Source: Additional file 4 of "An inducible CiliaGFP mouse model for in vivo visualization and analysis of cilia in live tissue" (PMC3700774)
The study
The authors made a mouse carrying a cilia-localized receptor fused to GFP (Sstr3::GFP) in the ROSA26 locus, switched on by Cre recombinase, and test whether it lets cilia be seen in fixed, freshly isolated and living tissues.

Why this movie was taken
It is part of the in situ imaging of kidney cilia in living EIIa Cre; CiliaGFP mice, in which the label can be mosaic. An 8- to 16-week-old mouse was anaesthetised (tribromoethanol, then isoflurane), and one kidney was brought out through a dorsal incision, with care not to damage its vessels or ureter, and placed on a coverslip in PBS in a chamber at 37 °C. Green is Sstr3::GFP, which marks cilia; no other marker is shown, so the tubule walls are not labelled. The paper describes imaging proximal tubules of the cortex. Single panel, high frame rate, shown at 26 fps; no printed clock. Scale bar 14 µm.

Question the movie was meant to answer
How are the cilia positioned in kidney tubules of a living mouse, and does their position or shape change over time?

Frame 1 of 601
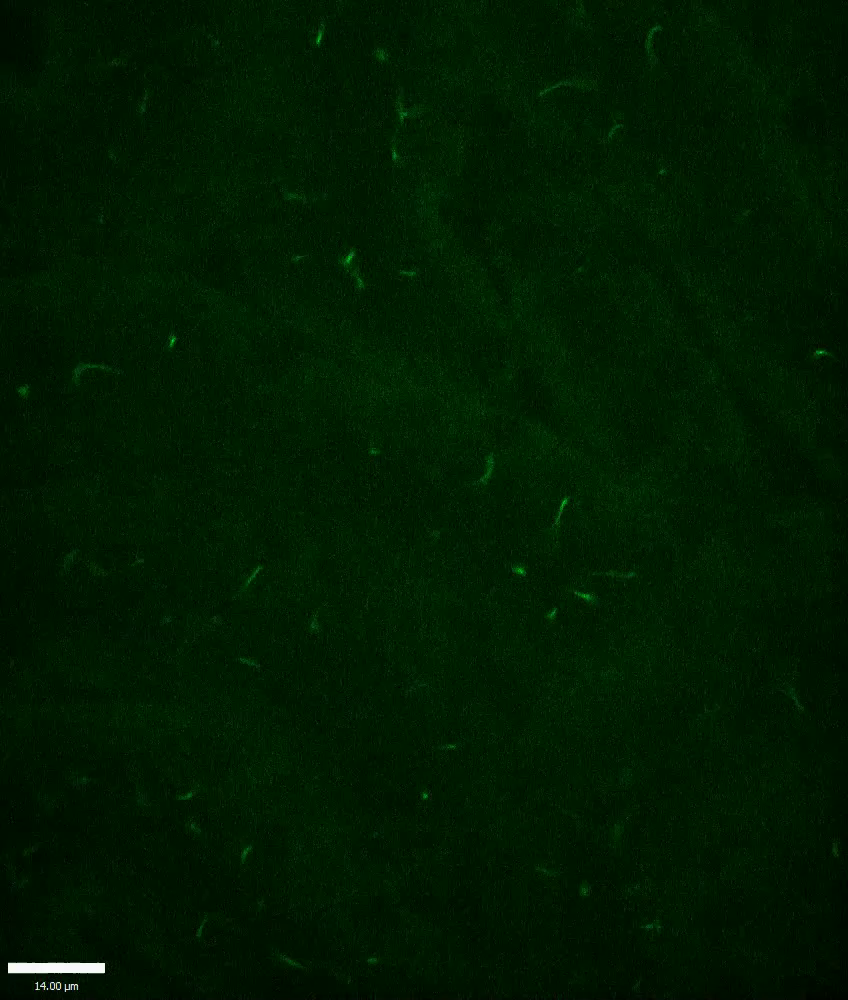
The epithelial cells of living kidney tubules each normally hold a single primary cilium into the lumen, a membrane-covered microtubule rod anchored at the apical surface by its basal body. Primary cilia generally lack the machinery for beating. From other work, they bend passively in fluid, and are proposed to sense flow or chemical signals through channels and receptors such as the polycystins, though their role as flow sensors is debated. Here Sstr3::GFP, a receptor that concentrates in the ciliary membrane, outlines them while the kidney keeps its blood supply, so filtrate may still be moving through the tubules. The movie asks whether that setting holds cilia still, deflects them or makes them sway.

At the start, dozens of cilia are labelled, spaced apart as expected for one per cell. Most appear about 2–8 µm long, but these are projected lengths: the dots are probably cilia seen end-on or cut by the focal plane. Some cilia are straight and others are arched, which fits flexible shafts bent by fluid or by contact with the wall, and they share no common direction across the field. Several tubules with different courses could explain that, but their walls are unlabelled. Gaps may hold unlabelled or out-of-focus cilia, since expression can be mosaic. One frame cannot yet reveal motion.

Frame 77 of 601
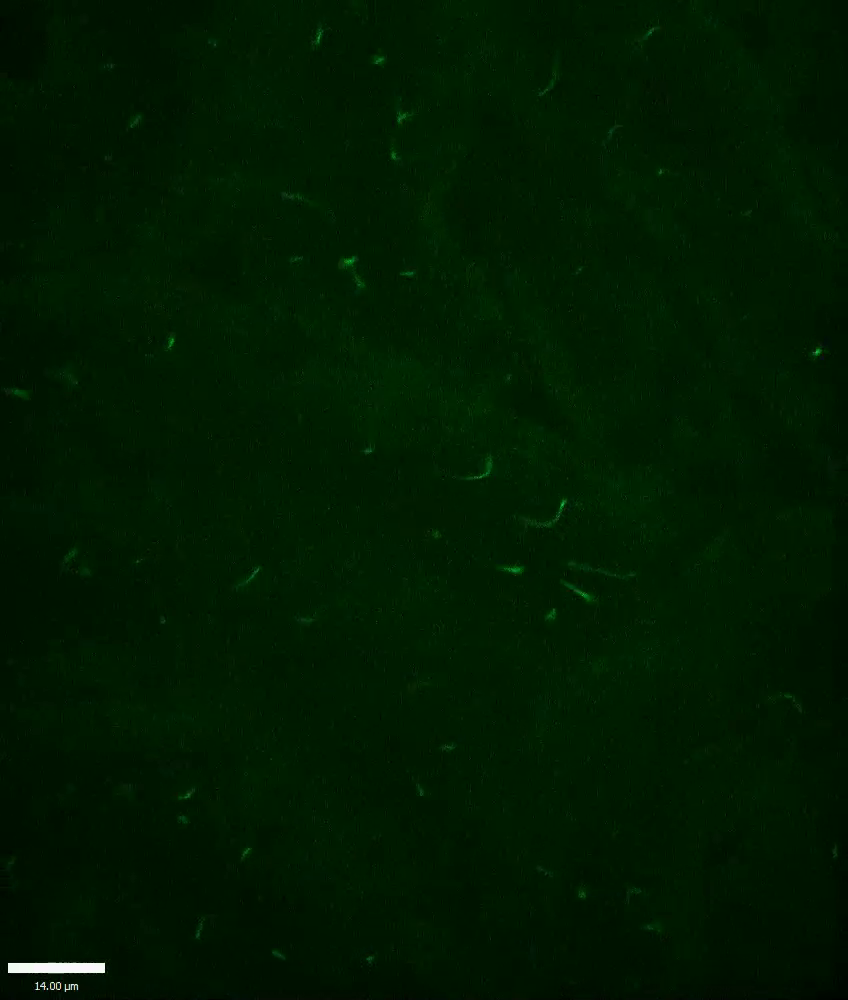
The cilia swing to and fro about fixed bases while the tissue around them shifts by under 1 µm, so something inside the lumens is pushing them. In the central cluster, two neighbouring shafts fold one way into J shapes, rise, bow to the opposite side and fold again about every four frames, or roughly six times per second of playback. Nearby cilia lean the same way at the same moments, and a pair far to the side reverses with them. This shared, regular reversal fits passive bending by fluid moving back and forth better than independent beating. If playback is real time, the rate is within the range of an anaesthetised mouse's heart (medians near 420 beats per minute, about 300–570; PMC10290602) and is probably too fast for breathing. Pulse pressure is therefore the likeliest driver, though that remains a guess.

One cilium that began as a dot repeatedly opens into a shaft, supporting the earlier end-on reading: it tilts into the focal plane, since growth takes far longer than this. Many short cilia hardly move, perhaps because they meet less drag or slower fluid.

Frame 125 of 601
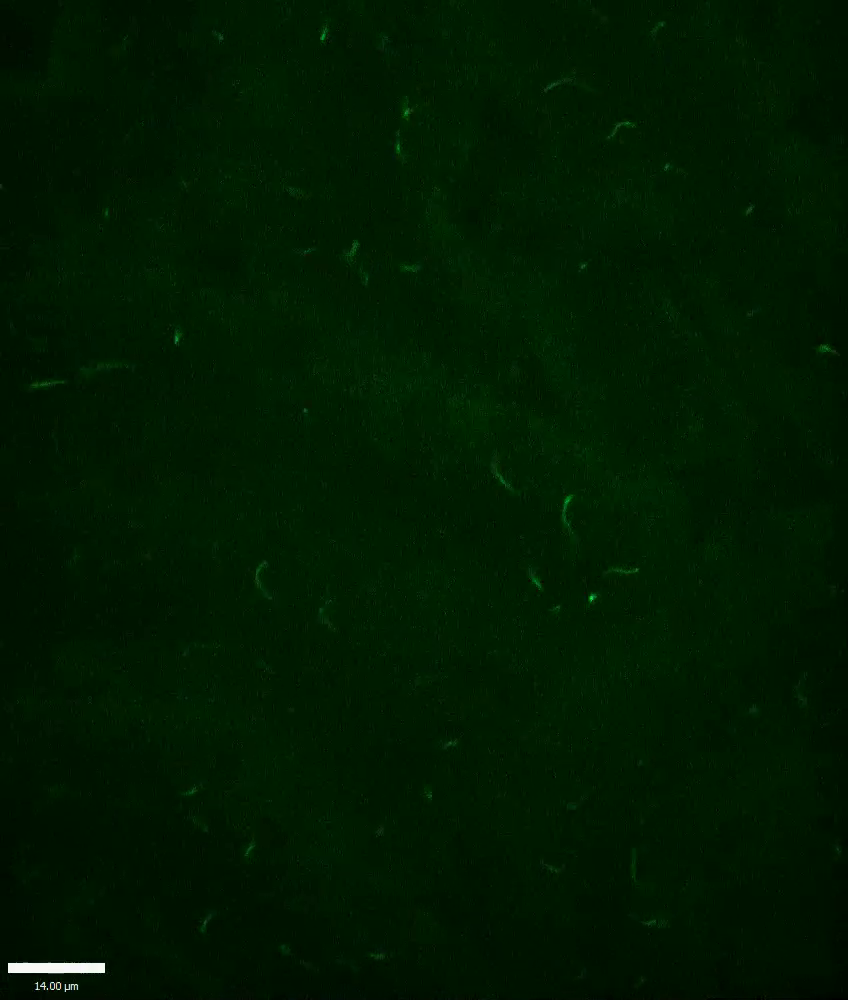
The lumen fluid probably keeps reversing at the same pace, about twelve times each way in these two seconds of playback, so the push is a sustained rhythm rather than a single surge. The two central cilia alternate between J shapes and a bow to the opposite side. In the second half they often look short, steep or blurred, with faint tips. These views fit shafts caught mid-swing by frames that fall between the extremes, so they need not mean that the push slackens. A neighbour to one side follows the same sequence, while one below them collapses to a dot and reopens, probably tilting toward end-on and back.

Elastic recoil of the axoneme and its basal anchorage could bring a shaft upright when drag falls. Reaching the opposite side suggests backflow, unless these cilia rest at that tilt. A distant cilium swings with them, which suggests a shared driver such as pulse pressure.

The tissue itself shifts by less than 1 µm, too little to explain the swings, although slight focal movement may explain why some cilia disappear and others appear.

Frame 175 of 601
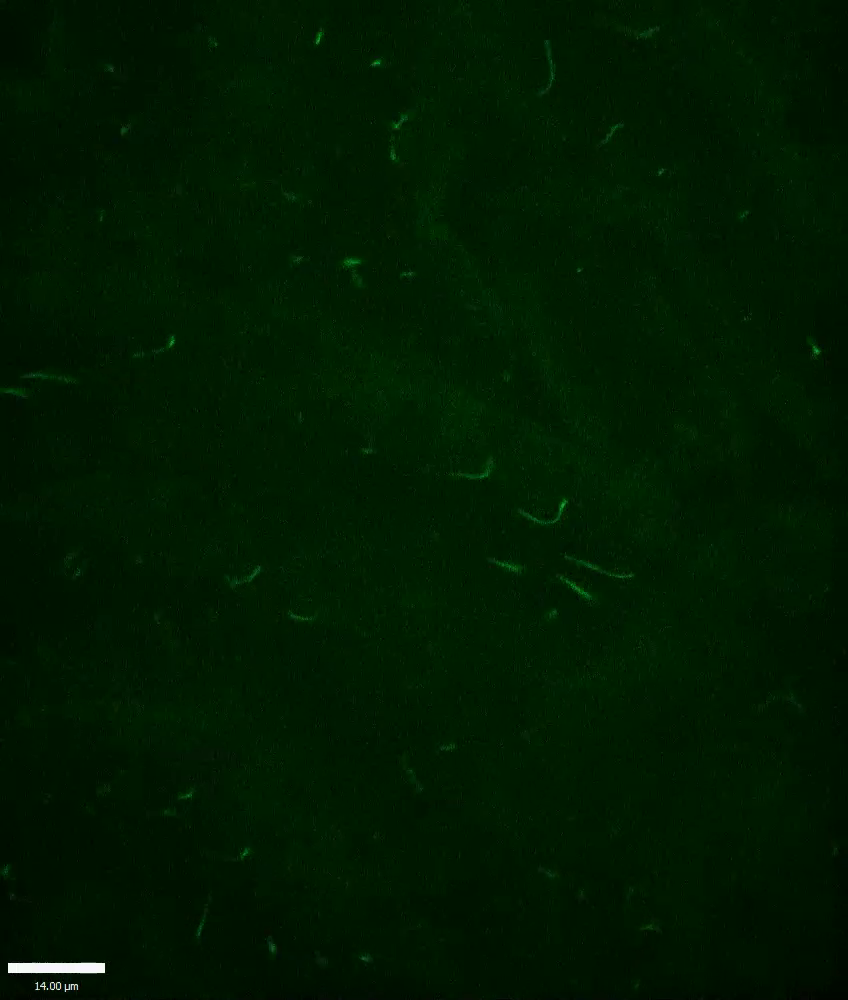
The cilia continue through about a dozen push-and-reversal cycles, so lumen fluid probably moves to and fro steadily. The two central cilia alternate between a bow to one side and a J to the other. Early views catch only part of the turn, and later ones catch both extremes in strict alternation, ending in the J. The curve sits near the base, where drag along a flexible shaft would produce the greatest bending moment, while the distal part trails with the presumed flow.

Each time the J forms, the neighbour that looked like a dot becomes a shaft again and another doubles to about 10 µm in projection, so the earlier 2–8 µm range underestimated some cilia. Two cilia far to the side flip with them, and another, elsewhere, swings in a different direction, as expected for differently oriented tubules sharing one driver. The tissue shifts by under 1 µm and oscillates in step with the cilia, which fits a pulse that nudges the kidney and drives the fluid together, without proving it.

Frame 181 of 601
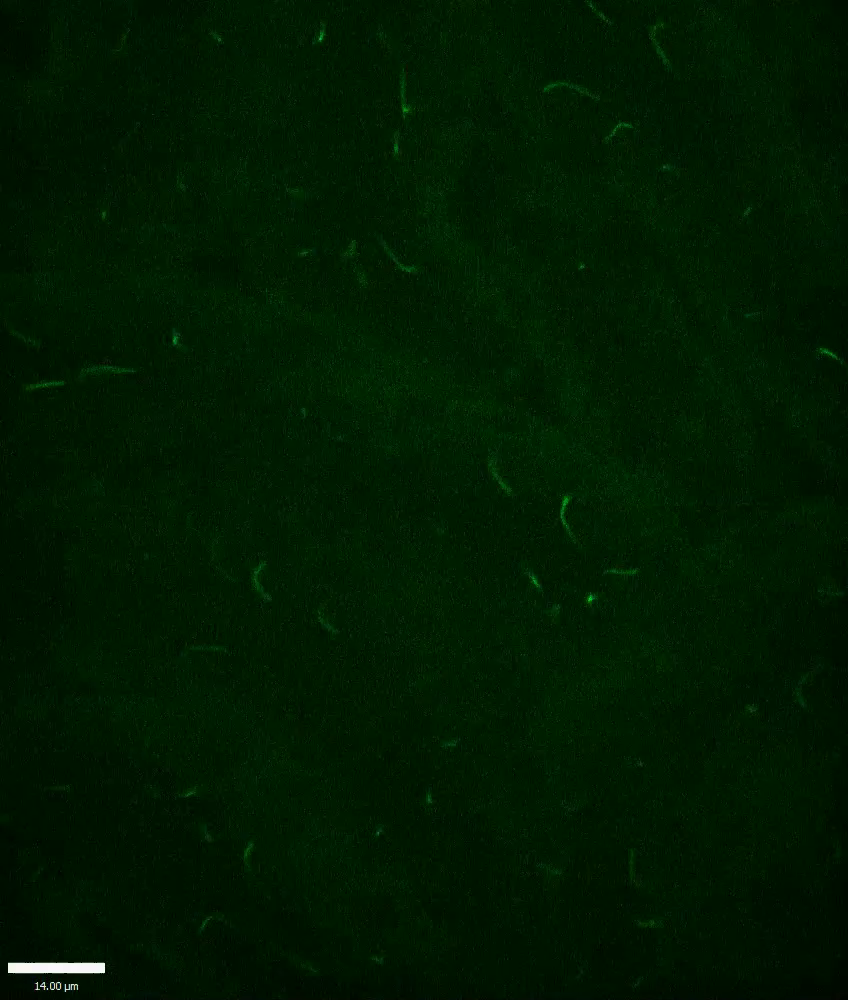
The lumen fluid probably keeps reversing, and here single cycles can be followed. The central pair flips from J shapes to the opposite tilt within two frames, is back in the J two frames later, then flips again. The far pair swings almost 180° about fixed bases while keeping its length, so these shafts pivot near their anchorage. In the cluster below, two cilia foreshorten, one to a bright dot, without crossing over, as if upright or nearly so.

The repeat takes about four frames, or 0.16 seconds of playback. If playback is real time that is about 380 cycles per minute, within the range of an anaesthetised mouse's heart (PMC10290602) and probably too fast for breathing, though neither was recorded. Shape alone cannot yet separate elastic recoil from drag in the return stroke, since micrometre-scale shafts might relax within tens of milliseconds. Point-like cilia move under 1 µm, so tissue displacement cannot produce the swings.

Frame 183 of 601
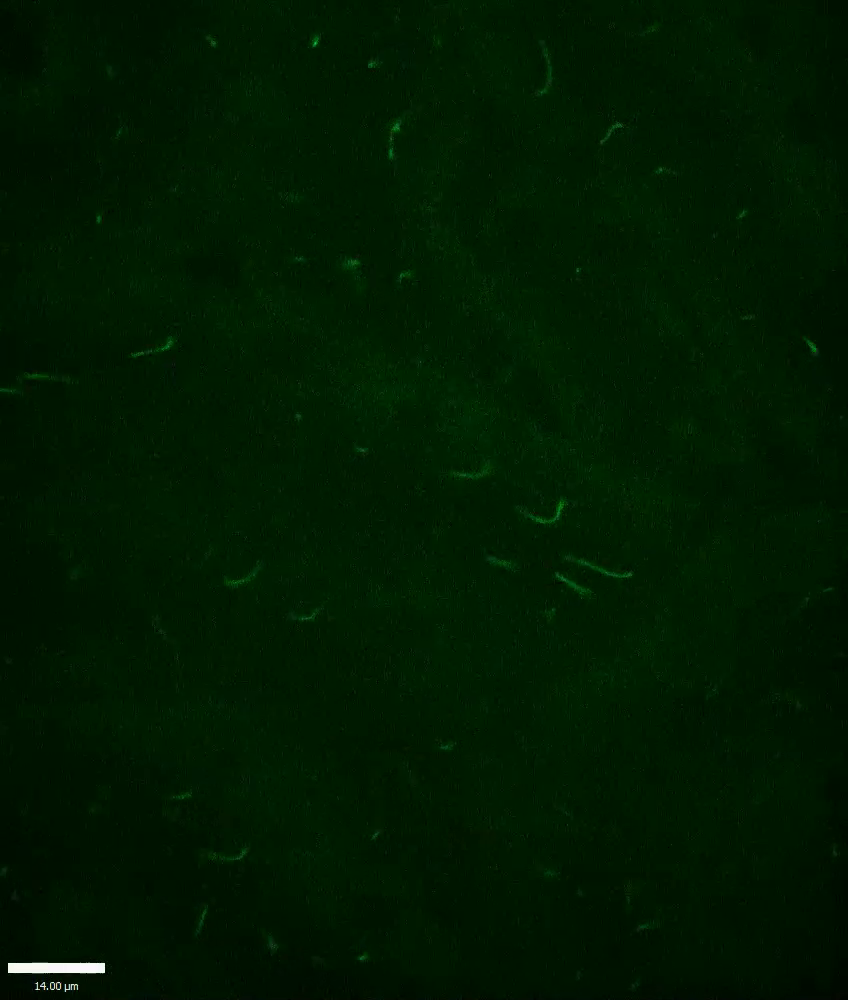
The lumen fluid has probably reversed again, pushing cilia in separated parts of the field over within two frames. The central pair swing roughly a quarter-turn about fixed bases back into J shapes, while cilia on either side of them swing toward the same side. The far pair flip almost 180° once more, and a neighbour that was nearly a point now lies over as a 6–7 µm shaft.

In the cluster below, the bright dot becomes a shaft again and its neighbour roughly doubles to 10 µm in projection, supporting the view that they had tilted upright rather than shortened. In the more strongly bent central cilium, the first few micrometres keep their direction while the distal part turns aside, as expected if basal anchorage resists drag.

An arched cilium elsewhere swings at a different angle, probably in a differently oriented tubule. Point-like cilia shift only about 0.7 µm, so tissue movement cannot explain the swings. Their synchrony favours a shared pressure source over independent beating, but does not identify it.

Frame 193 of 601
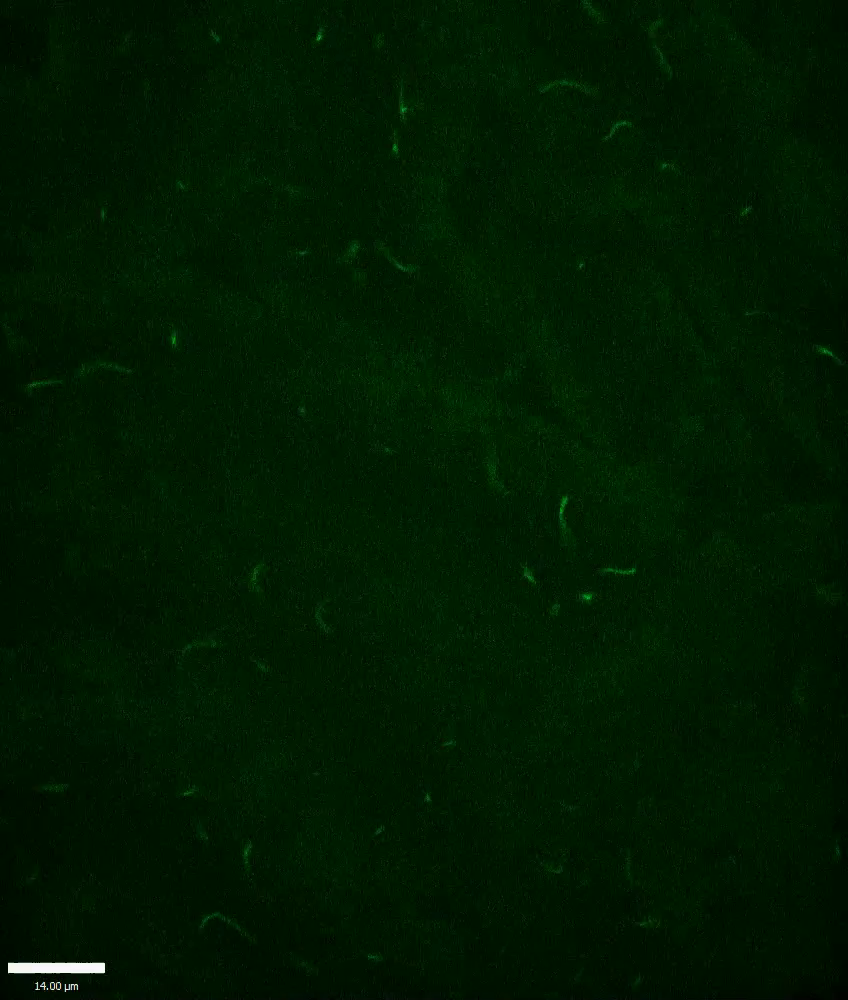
The cilia alternate between two repeatable postures, as expected if elastic shafts are loaded and unloaded by oscillating lumen fluid. From their J shapes the central pair pass to a straighter posture and back, three times over in about 0.4 seconds of playback, ending straighter. Their basal segments stay put while the distal parts swing roughly a quarter-turn, and two cilia below them foreshorten, one to a dot, probably rising toward upright. The straighter views reach less far to the opposite side than just before. They may simply fall short of the end of each stroke, because only a few frames sample each cycle.

The far pair still reverse by nearly 180°, and another cilium near the tissue edge bends into an arch, so backflow remains likely in at least some lumens. Point-like cilia shift by less than 1 µm and return in step with these postures. That coupling suggests that one body movement, most likely the pulse at this rate, both nudges the tissue and drives the fluid. The accompanying focal change probably explains cilia that appear in only one phase.

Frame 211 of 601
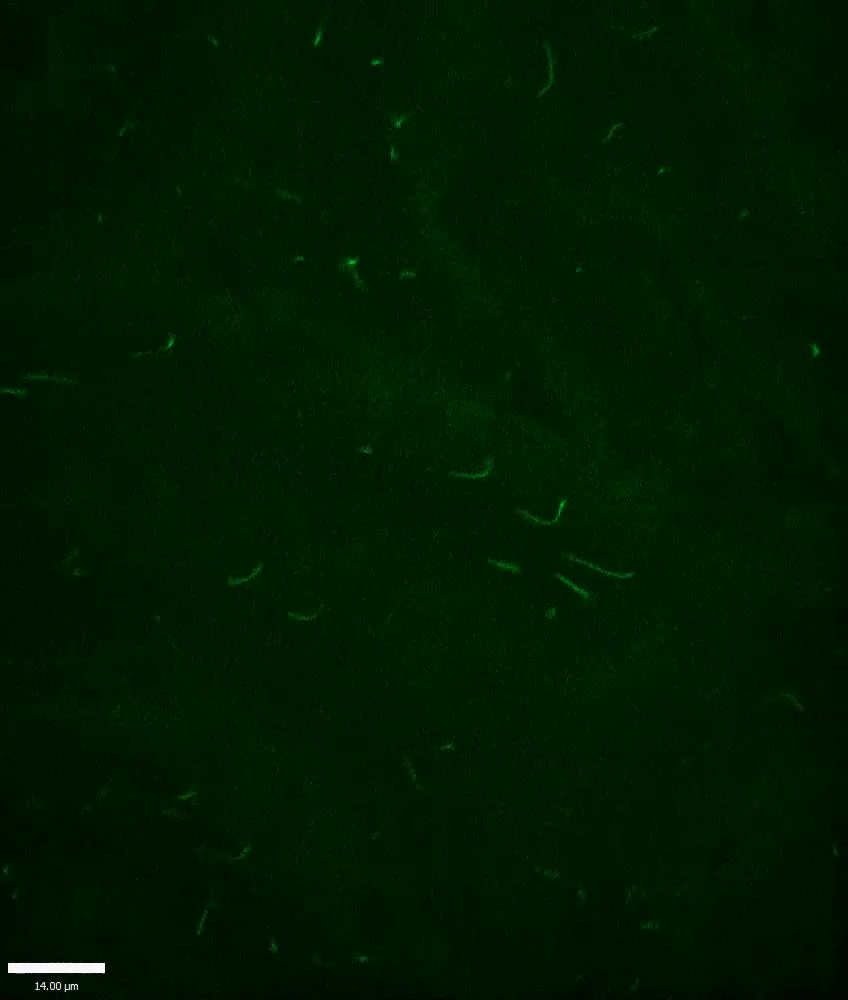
The cilia go through more than four further push-and-reversal cycles in 0.7 seconds of playback, deflecting by degrees as expected of flexible shafts whose curvature follows the instantaneous drag. The earlier "two repeatable postures" are better read as ends of a range. The more strongly bent central cilium folds into a J, bows back with its tip trailing to the other side, and repeats. Some views catch it steep and almost straight partway through a stroke, before it ends in a sharp J whose bend lies about 3 µm from its base. Its basal segment turns far less than its distal part, so anchorage probably still resists the load.

Below the pair, the dot opens through a short dash to a 6 µm shaft, and its neighbour again reaches about 10 µm. The far pair supply a missing step: one shortens toward its base while the other still arches the original way, then both lie reversed. It probably passes near upright, with local drag or stiffness setting when each turns. Point-like cilia shift only about 0.5–0.7 µm, so fluid moving to and fro remains the best explanation, with the pulse its likeliest but unmeasured driver.

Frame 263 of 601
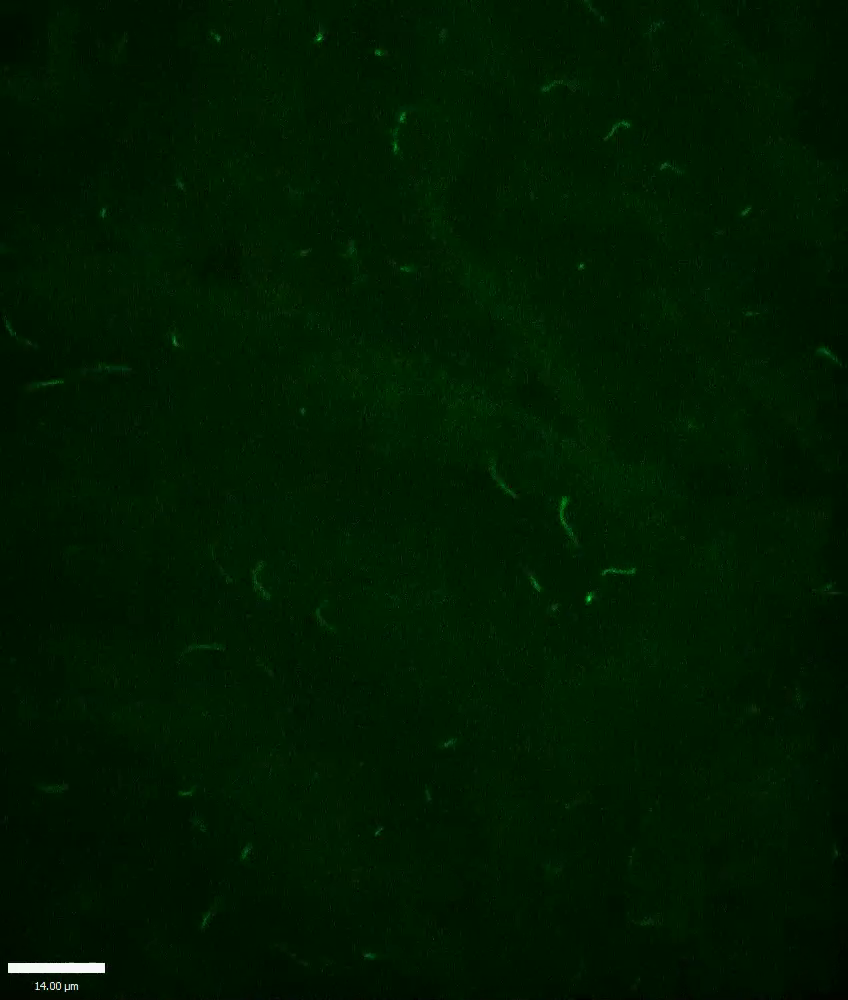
The lumen fluid probably keeps pushing the cilia both ways, about thirteen times in these two seconds of playback. The more strongly bent central cilium first appears mostly in straighter intermediate tilts, some blurred at the tip, as it would if caught mid-stroke. Later it alternates plainly between the J and a bow to the opposite side, and it ends bowed. A shaft merely relaxing as drag fades should straighten rather than curve in reverse, so backflow now looks likely here too.

Its partner and two cilia to one side swing the same way about fixed bases. In the cluster below, one cilium foreshortens again to a dot and its neighbour from about 10 to 5 µm, probably tilting out of the focal plane. The far pair again reverse, but at one moment one lies over while the other is nearly a point, so local drag or stiffness probably varies between adjacent cells. Point-like cilia shift only about 0.5–0.7 µm. The recurring postures show reversible bending without visible remodelling. The unbroken rhythm fits the pulse, which was not recorded.

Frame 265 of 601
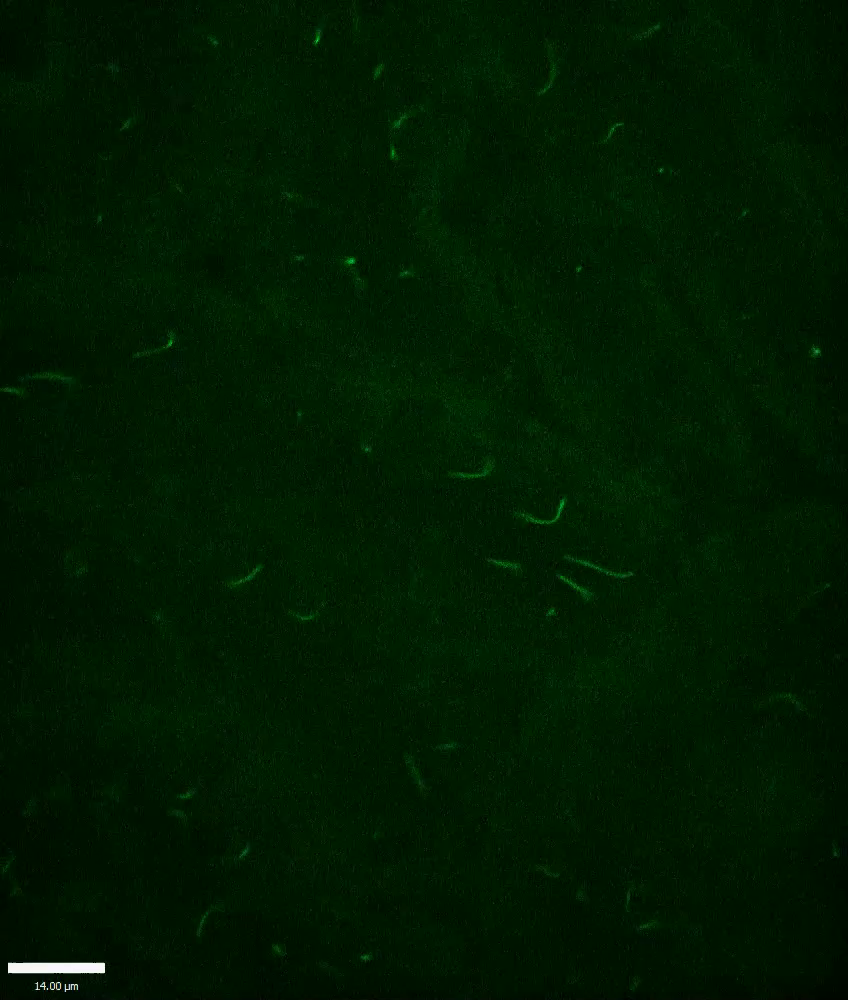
Lumen fluid probably reverses again, loading the cilia back into bent postures within two frames. In the more strongly bent central cilium, the basal 3–4 µm barely turns while the distal part swings past a right angle, so anchorage still resists the load. Its partner and two cilia to one side turn the same way, the far pair flip almost 180°, and below the centre a dot reopens to about 6 µm as its neighbour reaches 10 µm.

Near the far pair, a 2 µm dash becomes a 6 µm L, so some "short" cilia are long shafts seen nearly end-on. Elsewhere, two shafts shrink to dots as these lie over, as expected if differently oriented cilia are raised or flattened by one shared driver. Point-like cilia move only about 0.5 µm.

The speed of such a turn does not by itself show what moved the shaft, because micrometre-scale cilia might relax elastically within tens of milliseconds. Curvature in the reverse direction, seen just before, is better evidence for backflow.

